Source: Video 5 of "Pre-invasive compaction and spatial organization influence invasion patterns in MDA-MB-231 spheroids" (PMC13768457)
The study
The authors grow spheroids of the human triple-negative breast cancer line MDA-MB-231 (3,000 cells per well, 72 h, ultra-low attachment round-bottom wells) in a basement membrane extract assay. They film them with and without a supplementary collagen-containing Invasion Matrix, and track landmarks in the surrounding extracellular matrix (high-contrast fibre intersections or granules).

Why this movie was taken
It is the condition without Invasion Matrix; the spheroid is in Spheroid Formation extracellular matrix only. Single panel, label-free phase contrast, 4x objective, stitched from several tiles, at 37 °C and 5% CO2. Ten focal planes were taken per time point; which plane is shown is not stated. The dark mass near the centre is the spheroid. The yellow arrow was added by the authors to point out a matrix-associated landmark. Images 119 min apart, played at 1 image per second, 53.6 h in total; no printed clock. Scale bar 500 µm.

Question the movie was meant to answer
Without the Invasion Matrix, what happens over time to the matrix around the spheroid, and to the spheroid's cells and outline?

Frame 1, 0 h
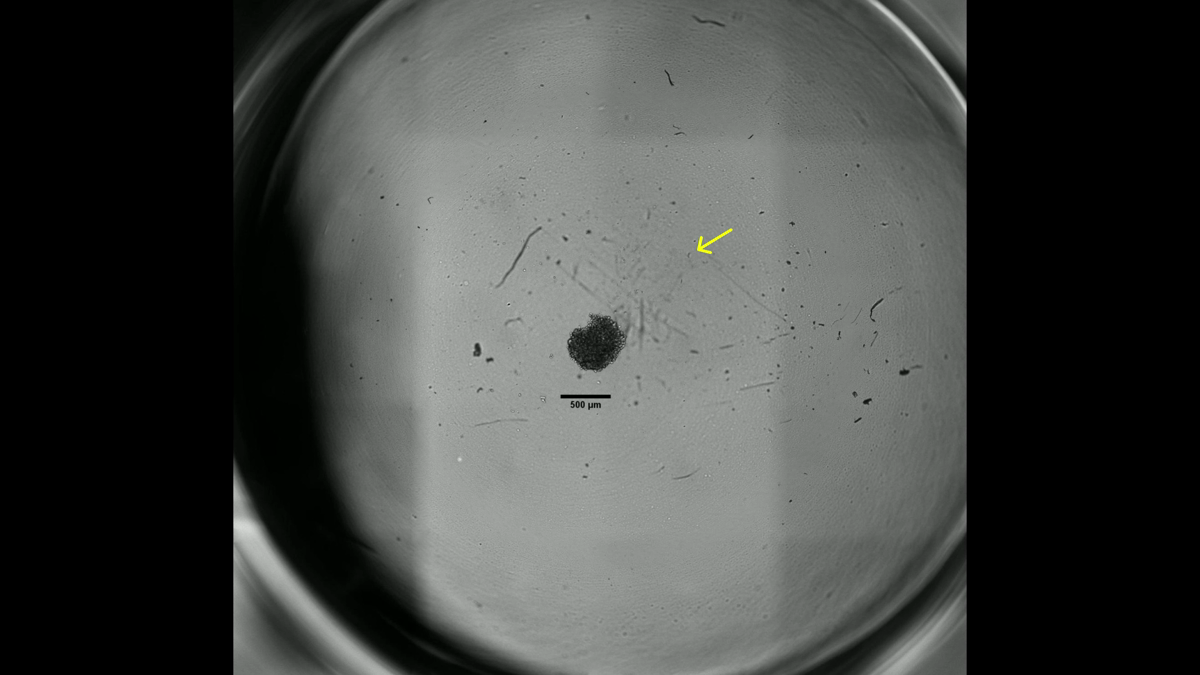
The system is a ball of MDA-MB-231 cells resting in a basement-membrane-type matrix. In other work, spheroids of these triple-negative cells show minimal E-cadherin, strong vimentin and loose adhesion [PMC13116449], so the aggregate probably relies heavily on integrins binding shared matrix. In fibrillar collagen, such cells typically grip fibres through integrins, pull with actomyosin, cut the matrix with proteases and crawl outward. Here the collagen-containing Invasion Matrix is withheld. The experiment therefore asks whether the cells can still haul on their surroundings, which would draw landmarks such as the arrowed one toward the spheroid, and whether they invade or simply stay together, compact or shed.

At the start the cells form one cohesive aggregate, irregular in outline and roughly 500 by 600 µm, thick enough to block most of the light. Its margin is bumpy with rounded cells, and a small knob projects from one side, consistent with loose packing. No invasive strands extend from it, and no dispersed cells can be confidently identified around it, although a few small bright-rimmed bodies could be loose cells. The arrowed landmark is a small dark granule about 1.3 mm from the spheroid's centre, among many finer granules. Large threads and a patch of faint, crossing lines also lie nearby; some may be matrix, others debris or marks on the plastic.

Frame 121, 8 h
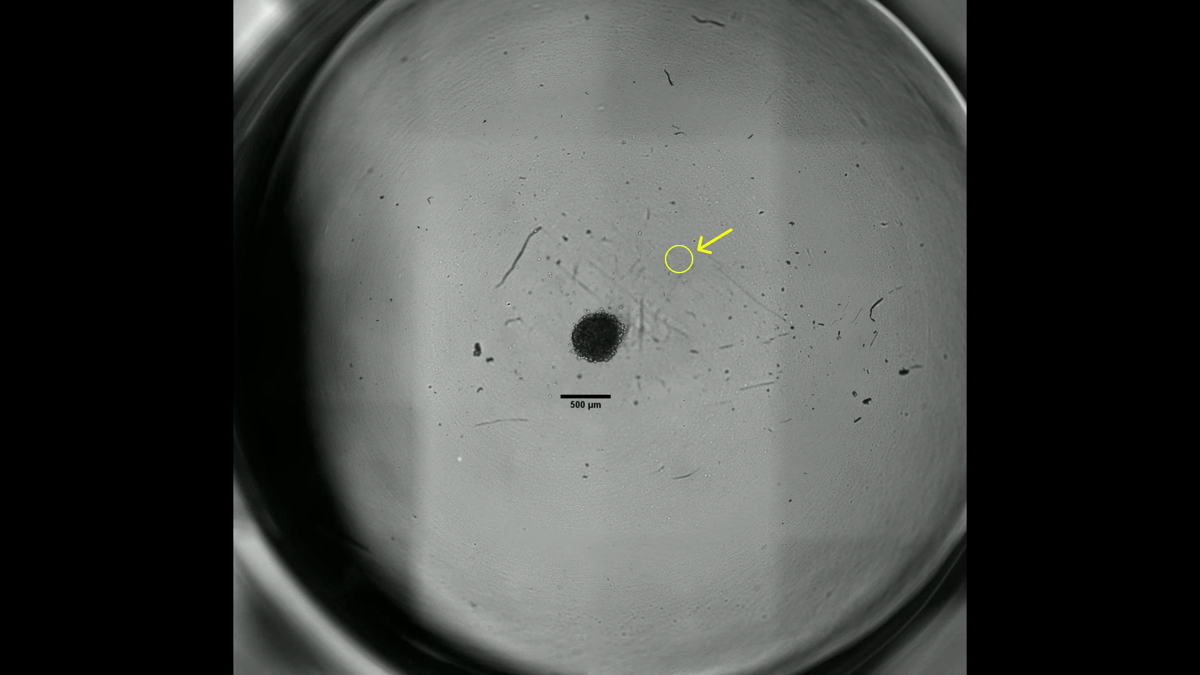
Material around the spheroid is being drawn inward while the aggregate tightens and rounds up, without invading. The arrowed landmark travels about 280 µm, and its distance to the spheroid's centre falls from roughly 1.28 to 0.94 mm. Other granules on the arrow's side, near the large thread and on the side away from the arrow move 250–400 µm, each along its own line toward the spheroid. Convergence from several sides fits cells reeling in a soft matrix through integrins and actomyosin. In collagen, fibrosarcoma spheroids pull beads inward at about 10 µm/h, and blocking myosin nearly stops it [PMC4791242]; the movement here is several times faster, so loose material sliding toward the low point of a round-bottomed well is also possible.

The spheroid absorbs most of its knob by 2–4 h and becomes a nearly circular body about 520 µm across. Its projected area falls only 5–9%, but its core transmits roughly 30% less light, so cells are probably packing tighter or stacking deeper, like a drop minimising its surface. Rounded cells still bead the rim, and no strands leave it. The centre shifts about 70 µm, mostly after 5 h, so the body is weakly anchored. Large threads and crossing lines stay put and probably lie on the plastic.

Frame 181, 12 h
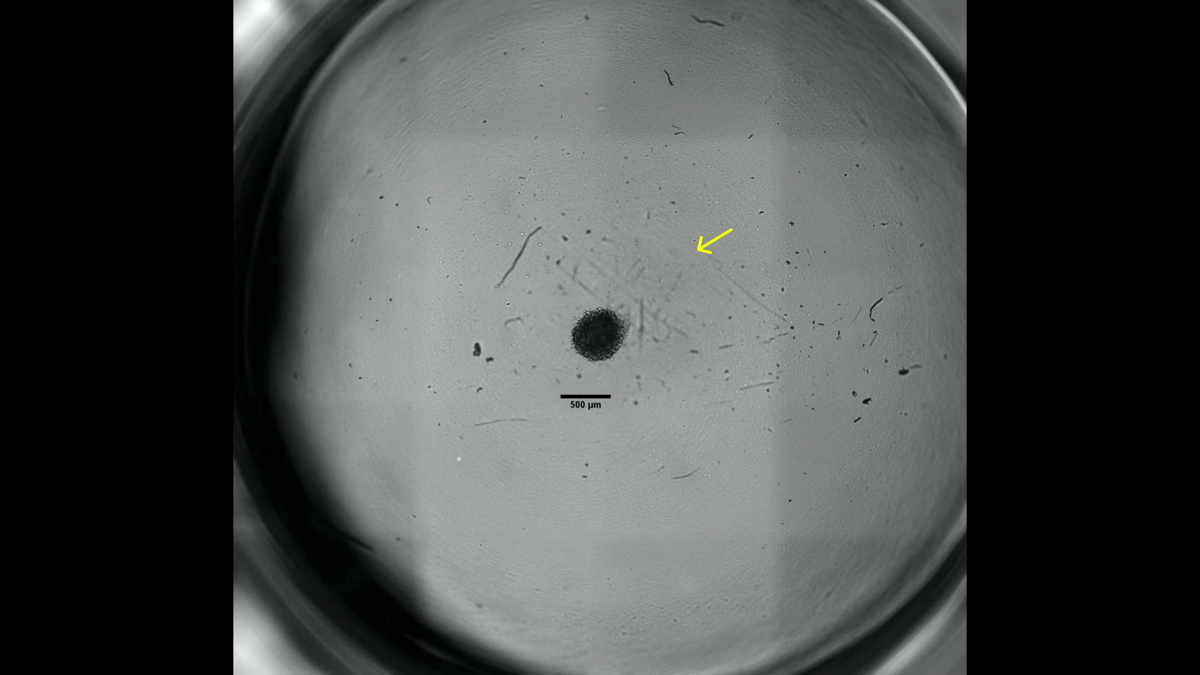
The spheroid has stopped compacting and holds its shape while surrounding material keeps moving toward it. The body stays nearly circular at about 520–530 µm across, so the early rounding was a fast phase that gave way to a plateau, probably because contractility and cohesion are now balanced by the resistance of packed cells. Rounded cells still bead the rim, and none has visibly spread or led a strand outward.

The arrowed landmark advances another 120 µm or so, which brings it from about 940 to 800 µm from the centre. A bright-rimmed body between the landmark and the large thread closes by about the same amount, and granules on the side away from the arrow also move in. The spheroid itself shifts only about 20 µm, so its drift has slowed and the approach is mostly movement of the surroundings. The spheroid hardly shrinks over this time, so the material is not simply following a contracting surface. Rim cells may be pulling matrix in and gathering it at or under the spheroid, or loose material may be sliding to the bottom of the well. The large threads stay fixed.

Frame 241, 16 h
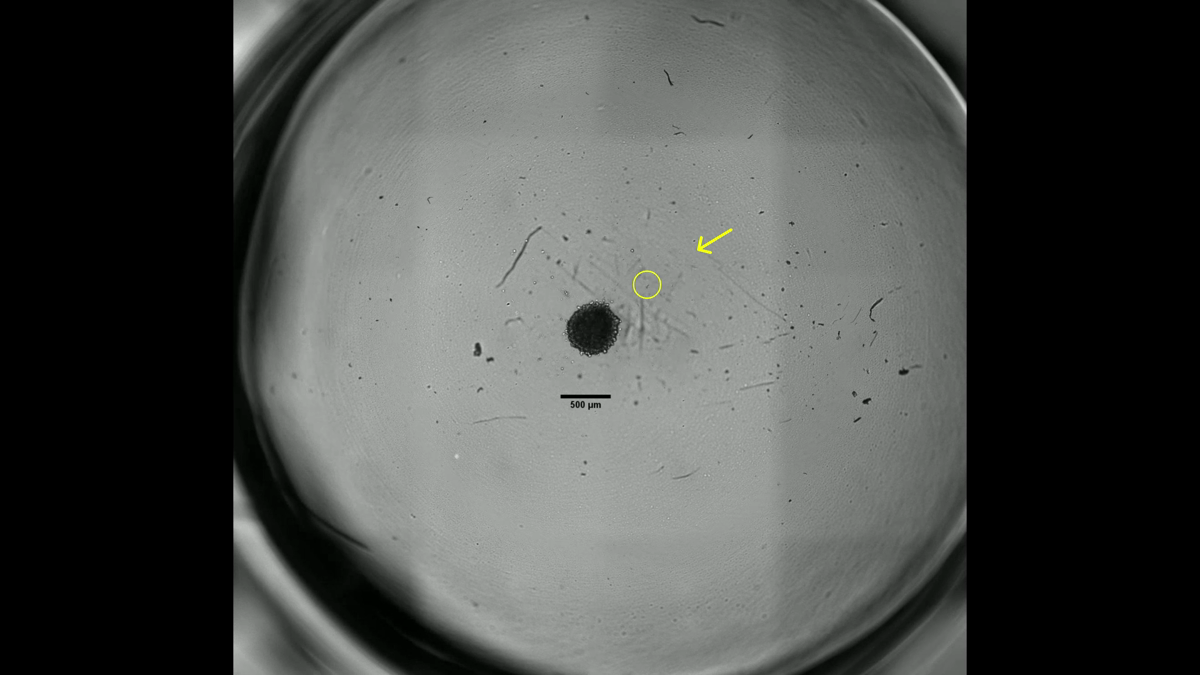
The spheroid has kept its compacted size but is moving again as one body, with no sign of invasion, and its surroundings continue to converge on it. It is about 530 µm across, so the size plateau holds, while its centre shifts roughly 80 µm past threads and marks that move only a pixel or two. Its drift has therefore resumed after the lull before 12 h. Individual rounded cells stand out more around the rim, perhaps because surface cells bind their neighbours weakly, but none elongates or leads a strand outward.

The arrowed landmark moves about 130 µm and now lies near 690 µm from the centre, inside the authors' circle, which marks its new position. The bright-rimmed body advances about 90 µm. Granules on the side away from the arrow also move in, so material approaches from opposite sides and cannot all be carried by one uniform current. The spheroid drifts toward the side where most loose granules lie, which would fit uneven, reciprocal pull between cells and matrix. A shared slide toward the well's low point remains possible.

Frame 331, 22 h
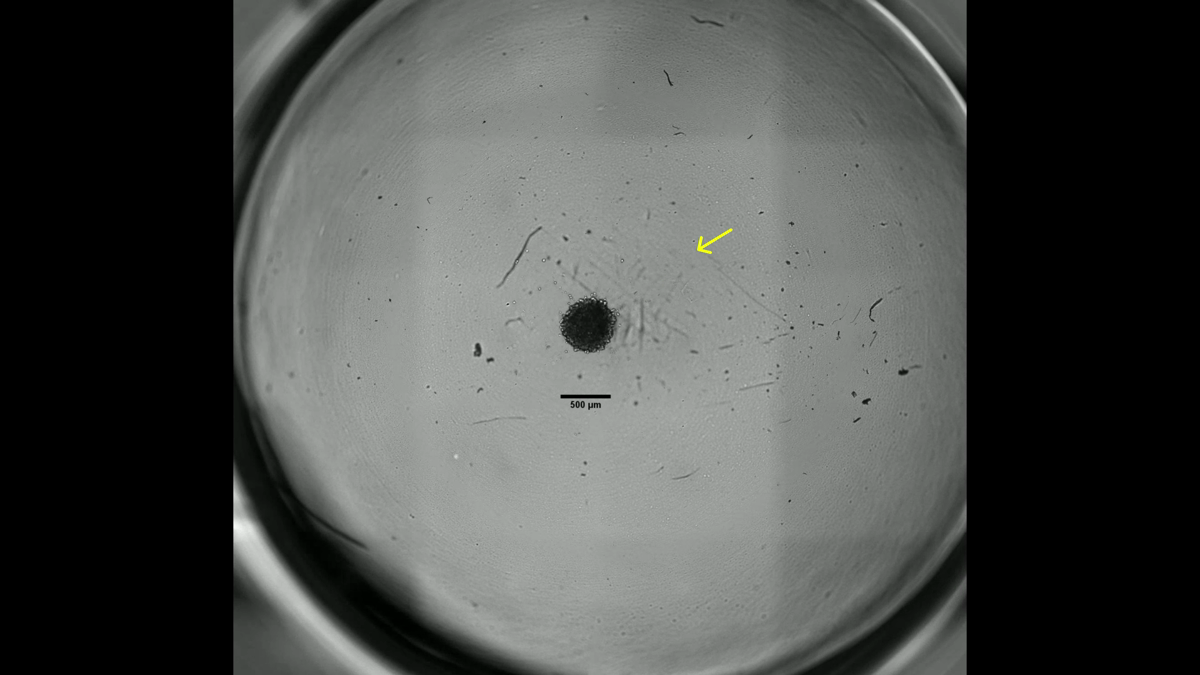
The spheroid is widening slightly instead of staying on its plateau, yet it still sends out no invasive strands. It now measures about 550 µm across, up from about 530 µm, and its rim is more beaded, with rounded cells standing out individually. Surface cells are probably relaxing their weak attachments to neighbours; proliferation could add to the width. The core stays as dark as before, so the body has probably not simply flattened. None of the rim cells has elongated or clearly detached.

The whole body drifts a further 50–60 µm past stationary threads. The arrowed landmark keeps coming, from about 690 to 570 µm from the centre, more slowly than at first. The bright-rimmed body beyond it moves about 140 µm and lies roughly 730 µm from the centre. A faint, transparent fragment on the arrow's side, perhaps a flake of gel, is also moving in. Granules on the side away from the arrow have come close to the rim. Convergence past fixed marks fits integrin-linked pull on a soft layer, although settling in the round-bottomed well could still carry loose material.

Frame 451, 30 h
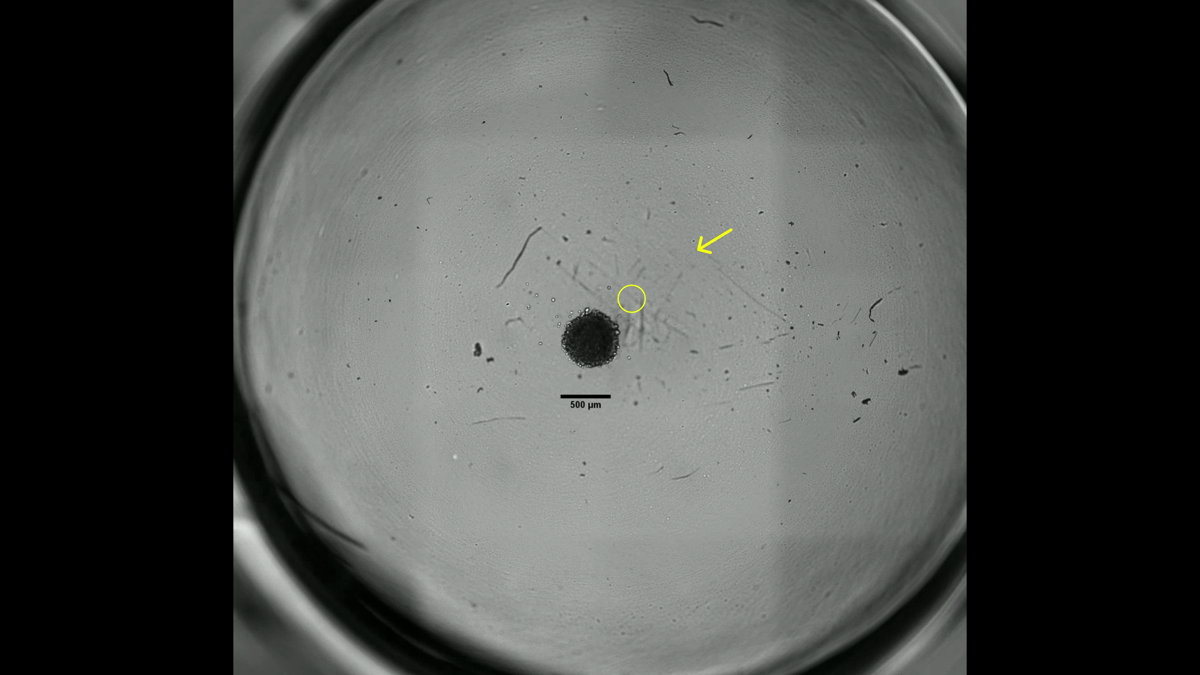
The arrowed landmark reaches the edge of the spheroid while the body keeps widening slowly without invading. The granule closes from about 570 to 360 µm from the centre, which puts it within about 70 µm of the rim; over 30 h it has travelled roughly 0.9 mm. The cells therefore gather landmark material even without the Invasion Matrix, whether by pulling or by lying where it settles. The transparent fragment also approaches, from about 1.05 mm to 0.8 mm.

The spheroid is about 580 µm across, with rounded cells still beading its rim and none leading a strand outward. Proliferation and relaxed cohesion could both contribute.

The spheroid reverses its earlier drift and slides about 140 µm, with its largest step around 26–28 h. The bright-rimmed body moves about 300 µm in broadly the same direction, and its distance to the centre narrows from roughly 730 to 540 µm; several others gather near the rim. This shared component suggests that part of the motion is the whole layer shifting, with the approach added on top. Size and bright rims fit loose, rounded cells. One beside the opposite rim could be a shed cell, though I cannot see it detach.

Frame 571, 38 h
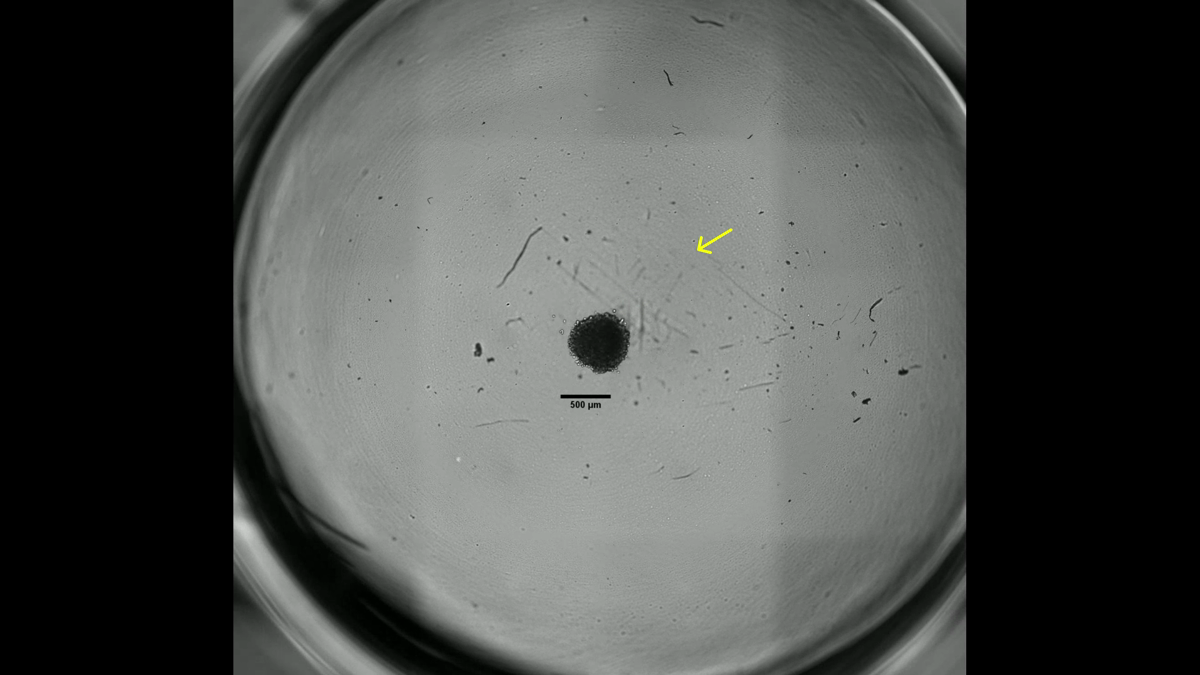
The spheroid is collecting the loose bodies around it while it widens, still without invading. The tracked bright-rimmed body travels about 250 µm to reach the rim, and the scatter on that side thins to a few beside the spheroid. Some have probably stuck to its surface, though others may be hidden beneath it or out of focus. If they are cells, shared matrix and integrins could hold them there. The arrowed landmark, close to the rim at 30 h, can no longer be picked out from 32 h, so it has probably been taken onto or under the spheroid. The transparent fragment closes from about 800 to 600 µm from the centre and fades.

The spheroid expands to about 600 µm across, with a more uneven outline. Accretion is now another possible contributor alongside proliferation and loosening, but no rim cell leads a strand outward.

The spheroid also slides roughly 90 µm, more than half of it in one step at 36–38 h. The bodies on the thread's side mostly travel in a similar direction but faster, so the gap closes; local pull or settling toward the well's low point could both do this.

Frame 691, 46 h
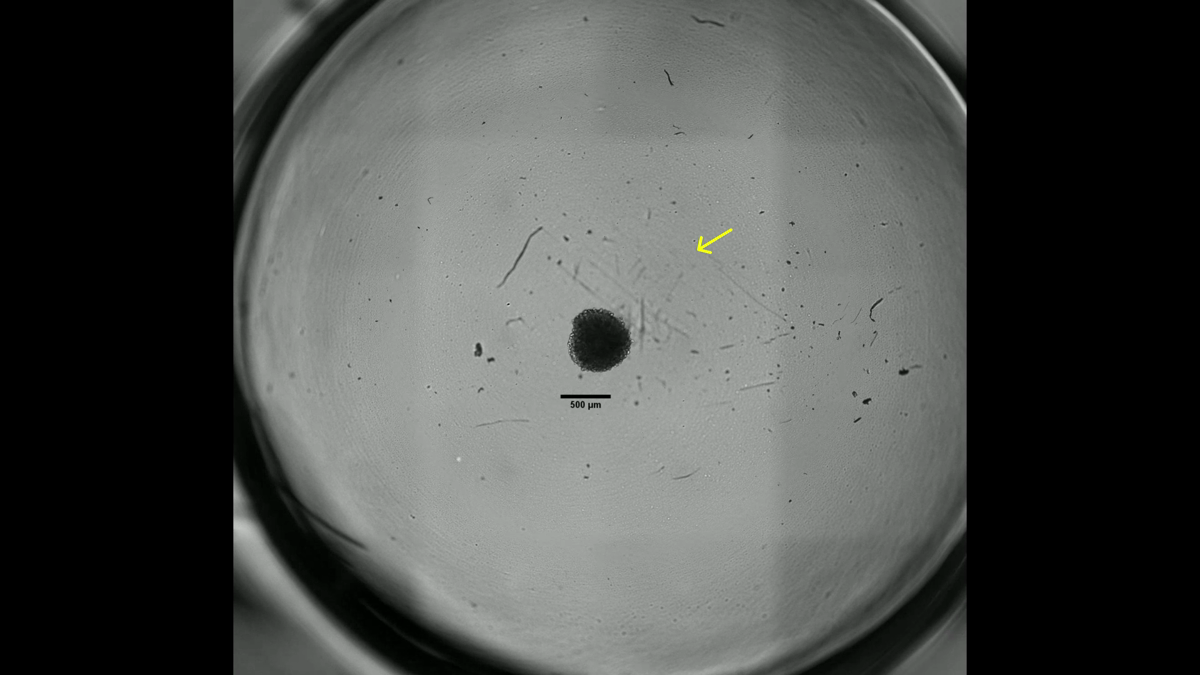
The spheroid has gathered, or moved over, the last loose bodies beside it and keeps widening, still without invading. The bright-rimmed bodies near its rim remain visible until about 42 h and are gone by 44 h. Some have probably joined its surface, although others could be hidden beneath it or out of focus. The spheroid grows from about 600 to 630 µm across and its core darkens slightly, so it is probably gaining thickness or material rather than flattening. By 46 h rounded cells form a more even margin; cohesion may be smoothing uneven patches.

Its net shift is only about 20 µm. It moves aside by about 60 µm at 42 h, then returns by 44 h while nearby marks stay put. Such a reversal suggests a weakly anchored body rocking or sliding, rather than cells crawling persistently. A blunt lobe on its lower margin at 40–44 h moves with the body and is smoothed away by 46 h, so it is a passing bulge rather than an invasive strand. With the loose material collected, stalled drift fits either exhausted local pull or arrival at the well's low point. The threads remain unbent.

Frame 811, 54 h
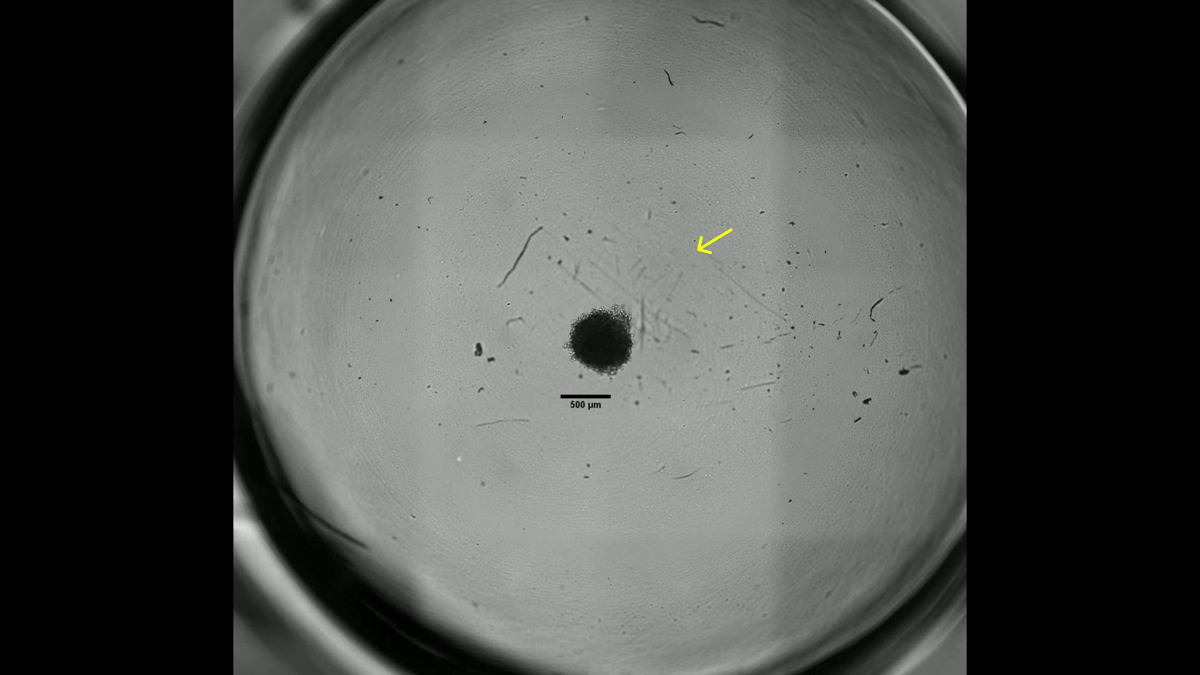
The spheroid is loosening at its surface, reversing the smoothing seen at 46 h, so that even outline was temporary. Its margin turns uneven from about 48 h, and bulges and pointed tufts come and go: one on the side away from the arrow at 48 h, a broad tongue at 50 h and a cell-tipped bulge at 52 h, each changed or gone in the next image. By 54 h rounded cells form a ragged fringe, broadest on the side facing the arrow, where a loose cluster stands out beyond the dense core. Including its fringe, the spheroid spans up to about 700 µm; the core has hardly widened.

Surface cells are probably losing their hold on neighbours, as weak cadherin adhesion would allow. Proliferation pushing cells outward, or dying cells rounding up, could look the same without a viability marker. The tufts could also be brief protrusions that fail without fibres to grip. Most resolvable fringe cells stay rounded and close to the mass, and no tuft extends into a lasting strand, so this is loosening or early shedding rather than clear invasion.

The spheroid's centre swings about 60 µm at 50–52 h and ends within about 30 µm of its 46 h position. The loose granules that reported inward movement earlier have gone from its surroundings, so late pull can no longer be read.

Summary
MDA-MB-231 spheroids show minimal E-cadherin and loose adhesion in other work [PMC13116449], so this aggregate probably holds together through integrins, shared matrix and contractility. Between 0 and 8 h the lumpy body absorbed its side knob, lost only 5–9% of its projected area but became clearly denser, and held about 520–530 µm to 16 h. It then widened steadily, reaching about 550 µm at 22 h, 600 µm at 38 h and 630 µm at 46 h. Its rim stayed beaded with rounded cells, smoothed briefly around 46 h, then became ragged by 54 h, spanning up to 700 µm.

From the first images, fine granules on several sides moved toward the spheroid. The arrowed landmark travelled about 0.9 mm in 30 h, roughly 30 µm/h, from 1.28 mm to about 0.36 mm from the centre, and was lost at the rim by 32 h. Bright-rimmed bodies, probably loose cells, followed, gathered around it by 30–38 h and were gone by 44 h. The whole body drifted some 200 µm from its start by 22 h, then returned to within about 60 µm, which indicates weak anchorage. Large threads and crossing lines stayed fixed and probably lie on the plastic. I saw no lasting invasive strands.

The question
For cells and outline the answer is clear: the spheroid compacts and rounds (0–8 h), holds (8–16 h), widens (22–46 h) and loosens at its surface (48–54 h), without visible invasion.

For the surroundings the movement is also clear: without the Invasion Matrix, landmark material still converges on the spheroid until it reaches the rim at about 30 h. Convergence therefore does not require invasion, or visible protrusions. Its cause is not settled. Approach from opposite sides rules out one uniform current and fits integrin-linked actomyosin pull, which in collagen draws beads toward spheroids of another cell line before invasion [PMC4791242]. However, loose material sliding to the low point of a round-bottomed well would look similar, and no force is measured. In a companion movie (Video 3), probably with the Invasion Matrix, the spheroid stayed within about 40 µm of its start over the same 54 h and grew radial protrusions from about 24 h. The comparison suggests that the added matrix anchors the spheroid and supports strands, though these are single examples.

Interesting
First, granules move hundreds of micrometres while the spheroid's radius shrinks by only about 10 µm. An elastic gel following a contracting ball could not do this, so cells may be reeling in matrix, or loose material may be settling. Confidence is high for the motion, low for its cause. Beads fixed in the gel, a myosin inhibitor and a dead-spheroid control would separate them.

Second, the spheroid drifts toward the side with most loose granules until 22 h, then reverses, with brief swings near 42 h and 50–52 h. Uneven pull could steer it, or it may rock on soft gel. Tracking it with and without contractility, on a flat well, would test this.

Third, width rises by about a fifth between 12 and 46 h while the core darkens, which argues against simple flattening. If the body stayed spherical, volume would rise by about two-thirds. Proliferation, accretion or thickening could explain this, although MDA-MB-231 spheroids elsewhere showed sparse Ki-67 [PMC13116449]. Confidence is high for widening, low for growth. Confocal volume, nuclear counts and EdU labelling, with and without division blocked, would distinguish them.

